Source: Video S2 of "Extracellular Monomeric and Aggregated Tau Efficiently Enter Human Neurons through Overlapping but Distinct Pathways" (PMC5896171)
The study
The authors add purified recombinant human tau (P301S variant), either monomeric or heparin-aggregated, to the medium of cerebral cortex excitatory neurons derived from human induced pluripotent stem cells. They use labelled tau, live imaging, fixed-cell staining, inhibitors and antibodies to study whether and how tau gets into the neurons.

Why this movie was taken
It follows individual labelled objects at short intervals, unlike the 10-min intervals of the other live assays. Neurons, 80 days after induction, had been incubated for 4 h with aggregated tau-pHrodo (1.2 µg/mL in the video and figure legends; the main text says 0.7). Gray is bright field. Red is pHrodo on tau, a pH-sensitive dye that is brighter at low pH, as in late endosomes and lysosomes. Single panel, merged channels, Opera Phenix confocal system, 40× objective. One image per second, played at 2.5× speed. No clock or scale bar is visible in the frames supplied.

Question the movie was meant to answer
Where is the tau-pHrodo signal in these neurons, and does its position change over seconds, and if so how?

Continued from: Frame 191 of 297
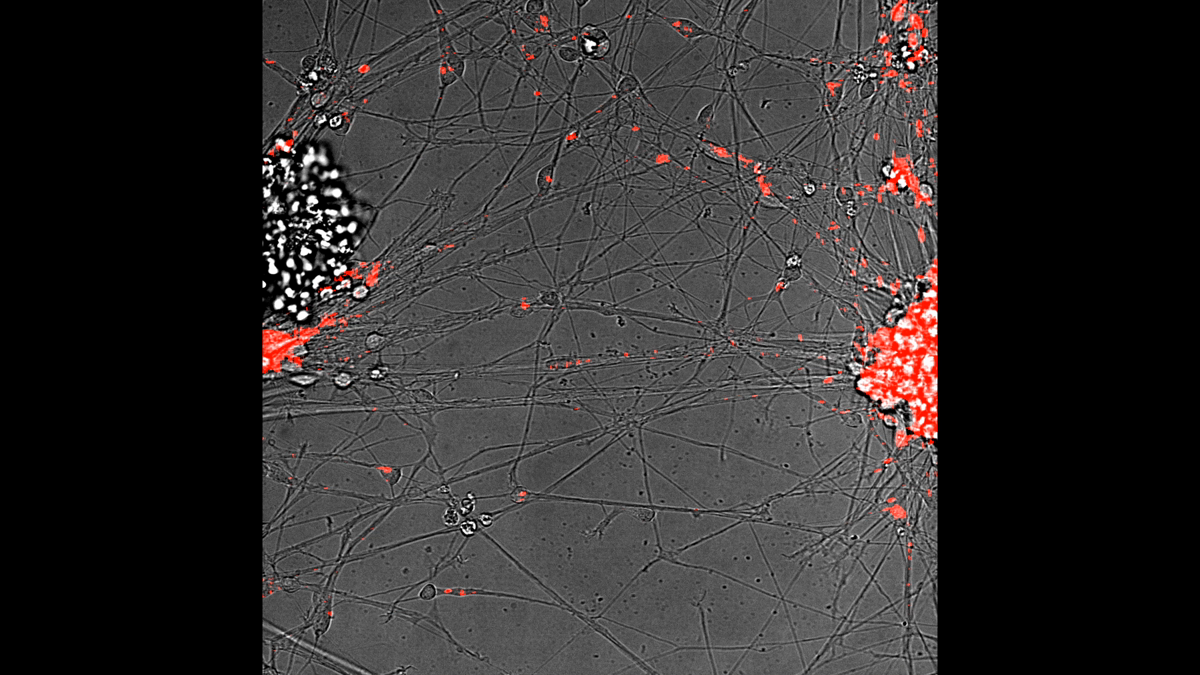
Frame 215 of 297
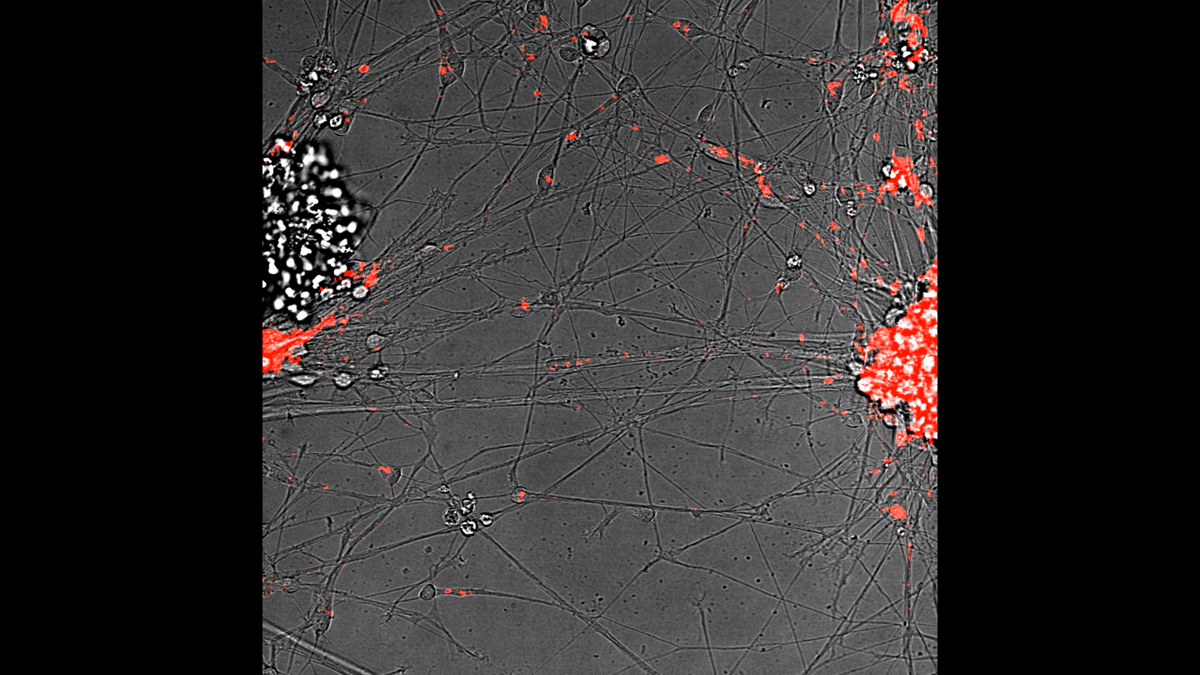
Some acidified tau cargo continues to move along neurites while the somatic stores stay parked. On the process running from the labelled chain of somata toward the large labelled cluster, a tau-pHrodo punctum moves away from the chain in two similar steps of about 2 µm, by 203 and again by 215, while the next punctum holds its place. On the thick bundle, the former leading member of the pair advances toward the same cluster at a similar rate, about 2 µm per second. For comparison, lysosome-marked organelles in mouse thalamocortical axons average 2.4 µm/s outward and 1.5 µm/s inward (PMC9718525), so this is fast motor transport rather than diffusion.

The direction relative to each organelle's own soma is unknown, because the parent cells cannot be identified here. Beyond the row in the bundle, the bright punctum that had reversed now stays parked. The spot where processes cross fades and the neurite descending from the chain gains one as the image softens, so focus can explain those two changes.

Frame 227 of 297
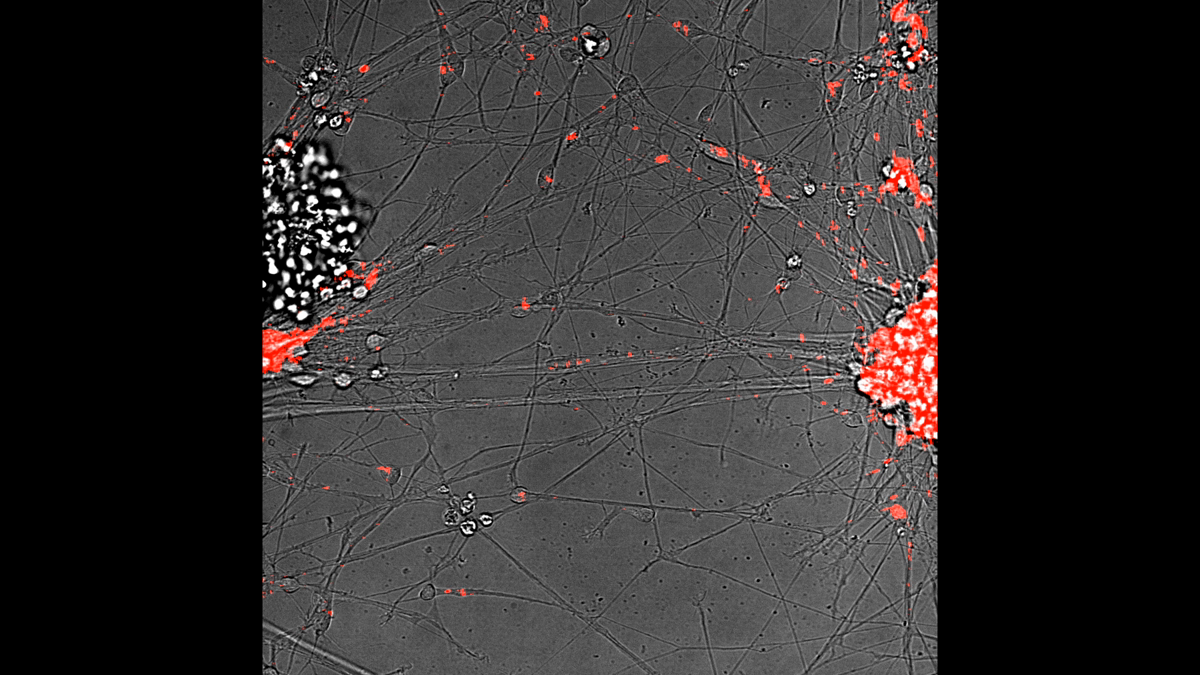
Acidified tau cargo spreads out along the bundle leaving the labelled patch below the mostly unlabelled cluster: a short row of tau-pHrodo puncta lengthens there over one new image, about 1 s. Late endosomes or lysosomes leaving a crowded store would explain it; the image is slightly softer, so some spots may only have come into view. Beside a small elongated soma in the same fan, the compact signal changes outline at the end nearest the soma but its main body stays, so packed organelles are shifting rather than dispersing. A faint punctum farther along is moving away from it.

On the thick bundle, the small punctum running toward the labelled cluster takes another step of about 2 µm. The bright punctum just beyond the row leaves its pause and shifts about 2 µm the same way. On the process from the labelled chain, the punctum that had been running stops. Runs that begin and end separately on different neurites point to motors acting organelle by organelle. Large somatic stores persist without clear gain or loss.

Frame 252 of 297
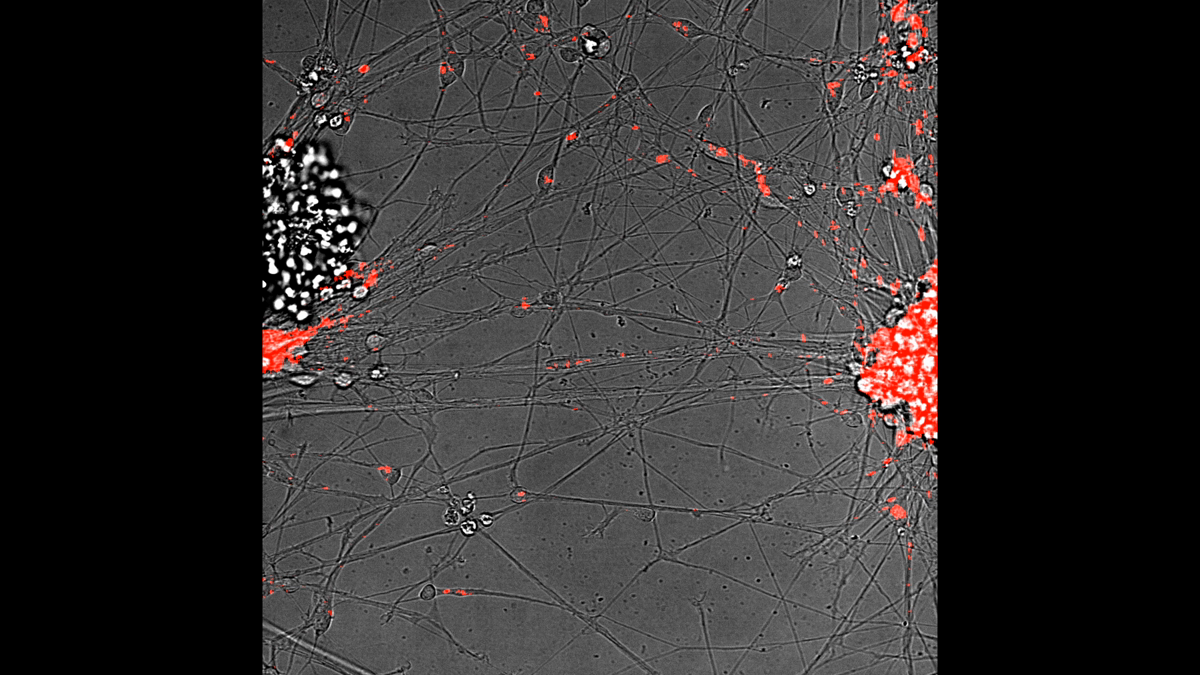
Acidified tau cargo moves both ways relative to the labelled cluster, with individual organelles leaving parked neighbours behind. On the lower strand of the thick bundle, a tau-pHrodo punctum that had long been parked advances toward that cluster in two successive steps, by 244 and again by 252, covering about 4 µm, while its partner hardly moves. On the upper strand, the bright punctum just beyond the row turns back and shifts the other way, also in two steps. Closer to the cluster, one small punctum keeps running toward it at about 2 µm per second while another comes from the cluster side to meet it.

Opposite displacements in the same bundle cannot come from drift or bulk flow, and they fit late endosomes or lysosomes pulled by motors along microtubules. Dynein and kinesin could both contribute, but so could dynein alone in axons of opposite orientation.

The neurite descending from the labelled chain briefly shows extra puncta at 244, then dims by 252, while faint spots appear where processes cross; some upper somata look sharper, so focus may explain these. Large somatic stores persist without clear gain.

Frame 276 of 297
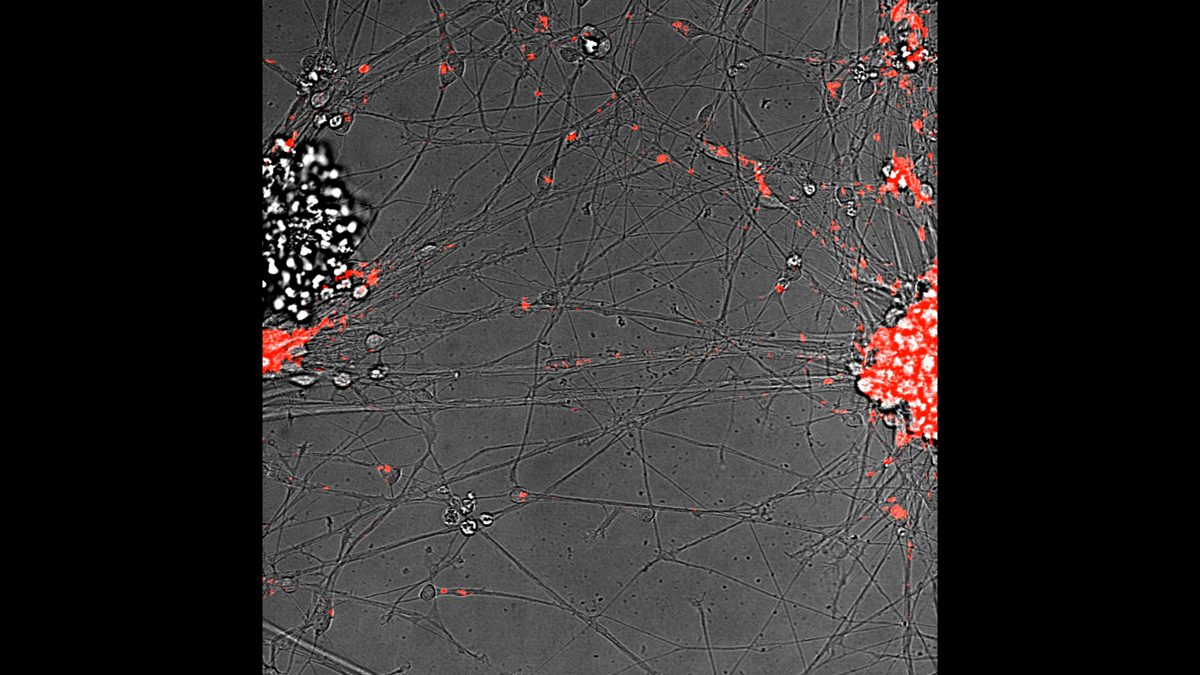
Acidified tau cargoes pass one another on the upper strand of the thick bundle. Close to the labelled cluster, one tau-pHrodo punctum travels toward it and another away from it; they meet by 264 and have separated again by 276, about 1 s later, each most simply continuing its course. A bounce would look similar, but steady speeds on both sides favour passing, on separate microtubules or in separate neurites. Farther out, the bright punctum beyond the row pauses, then steps about 3 µm farther from the cluster. On the lower strand, the punctum that had advanced has stopped.

A punctum on the process of the isolated soma above the bundle moves toward the compact store in that soma. If the process is that cell's own, this is retrograde movement of a late endosome or lysosome, as dynein would drive in an axon. Beside the lower isolated soma, the compact spot nearest the rounded cell body shifts about 1 µm toward it, widening its gap from the next store. Most somatic stores persist, with no clear net delivery or release.

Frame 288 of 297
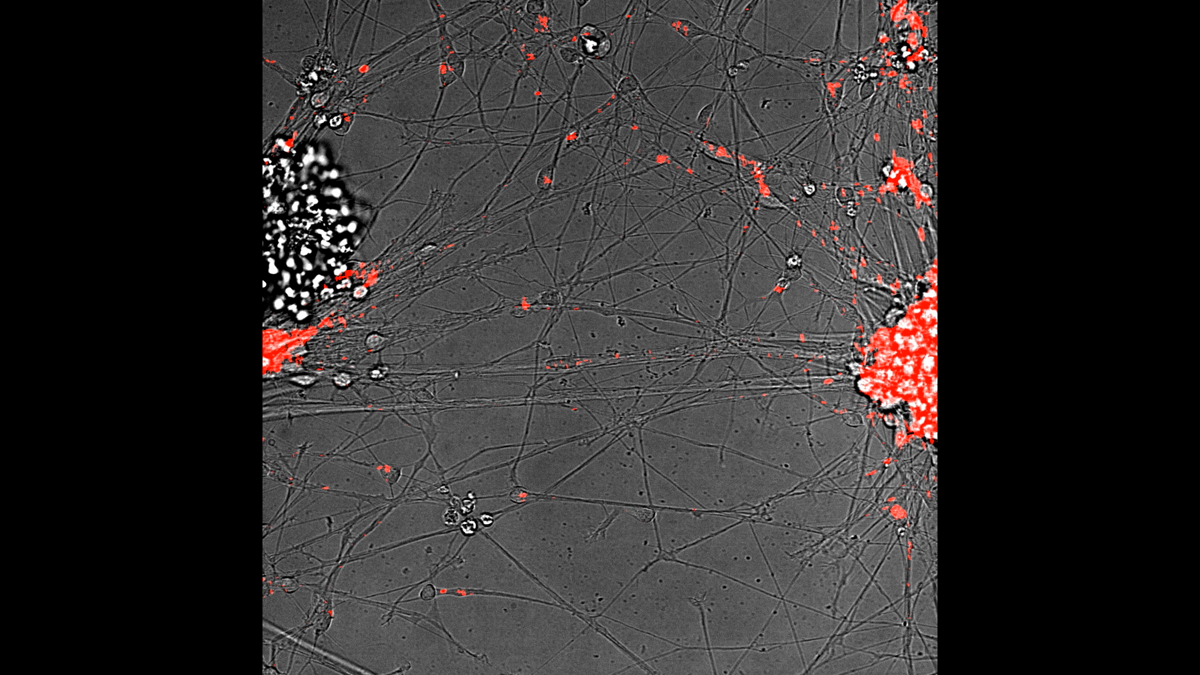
A minority of acidified tau cargoes continue their courses over one new image, about 1 s, while most stay parked. On the upper strand of the thick bundle, close to the labelled cluster, the two tau-pHrodo puncta that had passed each other move farther apart, one about 2 µm nearer the cluster and the other farther from it, so the group there looks more spread out; larger puncta beside them do not move. On the process of the isolated soma above the bundle, the punctum again shifts slightly toward the soma. These steps extend earlier ones, as expected of late endosomes or lysosomes on motors.

Farther out on the bundle, a few faint spots appear beyond the persistent row, but the image is softer and they could have come into focus. The bright punctum beyond the row does not move. The two main spots beside the lower isolated soma remain separate. Somatic stores again show no clear gain or loss: movement in neurites is supported, but net delivery to somata is not.

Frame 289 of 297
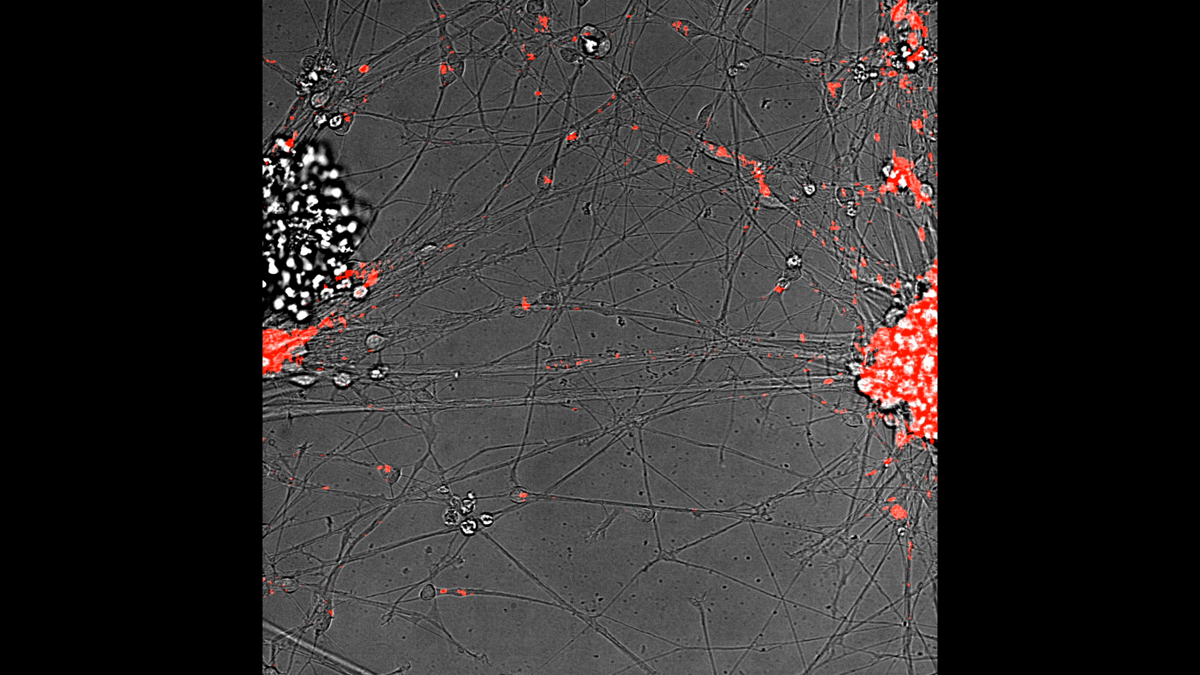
The acidified tau cargo shows no visible movement in this step: every tau-pHrodo punctum and somatic store keeps its place between frames 288 and 289. This is the same image shown again, since a new one appears only every 12 or so frames, so the stillness is not evidence that organelles are paused. At one image per second, the 21 images between frames 45 and 288 cover only about 20 s of the neurons' activity.

The persistent row in the thick bundle lies largely within an elongated, outlined swelling, with puncta along its edges. This could be a flattened cell body or a neurite varicosity. If so, the row may be lysosomes held around a nucleus or collected in a swelling, rather than a pausing place along a plain axon, although overlapping neurites could give the same outline.

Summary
Human cortical neurons hold aggregated tau in acidic compartments after 4 h of exposure. Probably these are late endosomes and lysosomes, since pHrodo brightens in acid. A new image appears every 12 or so frames, so the 21 images (frames 45–288) span about 20 s.

Two populations persisted throughout: large stores in or beside somata, often to one side, and small puncta along neurites. Somatic stores stayed in place, with no clear gain or loss, although the display is saturated in the brightest ones. Most neurite puncta stay put from one second to the next, but a minority make directed runs along neurites that hold still. The clearest cover roughly 10–22 µm at about 2 µm/s, taking the field as about 320 µm wide. One punctum on the thick bundle ran about 13 µm away from the labelled cluster (frames 45–130), turned back (143–167), parked, and later moved outward again. Another ran about 22 µm toward that cluster (155–288) and passed one coming the other way (264). On the thin process between two upper somata, a punctum crossed most of the gap, with a pause of about 4 s (106–155).

Lysosome-marked organelles in mouse cortical axons move at similar speeds (1.5–2.4 µm/s, PMC9718525). Dynein and kinesin on microtubules, with pauses and reversals, would explain this, although motors and microtubules were not imaged. Net delivery to somata was not seen.

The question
The movie answers this well for location and movement. Acidified tau lies in somata and as puncta along neurites. Position does change over seconds: a minority of neurite puncta run along their process, in both directions, with starts, stops and reversals, while neighbours and somatic stores stay put. Frames 45–167 and 155–288 on the thick bundle, and 143–215 on the process from the labelled chain, show this best. Opposite runs beside parked puncta argue against drift or bulk flow.

Focus wanders: when cells sharpen (106, 155, 191–203, 252–264) faint puncta drop out in some places and appear in others. The changing spots where processes cross, and on the neurite descending from the labelled chain, mostly follow focus and are not good evidence of transport.

Anterograde or retrograde direction is established for few puncta, because most parent cells cannot be identified. Two tentative exceptions are a punctum that moved out from an isolated labelled lower soma (45–130) and partly returned (155–179), and one that moved toward the isolated soma above the bundle (240–288). Organelle identity is inferred from pHrodo, and tau in neutral compartments would be underrepresented.

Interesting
1. The persistent row in the thick bundle lies largely inside an elongated, outlined swelling (frames 45–288), and an outlying punctum travelled back and joined it (143–191). Lysosomes might be held in a varicosity or around the nucleus of a flattened cell. Confidence is moderate for the location, low for the cause. Nuclear, membrane and LAMP1 labels in a z-stack would distinguish these.

2. Labelling is uneven: one cluster glows almost throughout, the other is mostly unlabelled despite a strongly labelled patch beside it, and a group of rounded, refractile cells lacks signal (all frames), although another rounded cell carries some. Cells may differ in uptake, acidification or viability. I am confident of the pattern but not the cause, and optical thickness may contribute. A viability dye, LysoTracker and pH-insensitive labelled tau would separate these.

3. Growth-cone-like endings in the lower field remodel within 20 s: fine filopodium-like extensions shorten, curl or bend (frames 45, 118, 203, 288), yet they show almost no tau-pHrodo. The remodelling is clear; whether growing tips take up little tau, or export it before it acidifies, is a guess. Actin labelling with dual-labelled tau, imaged from first exposure, would test this.

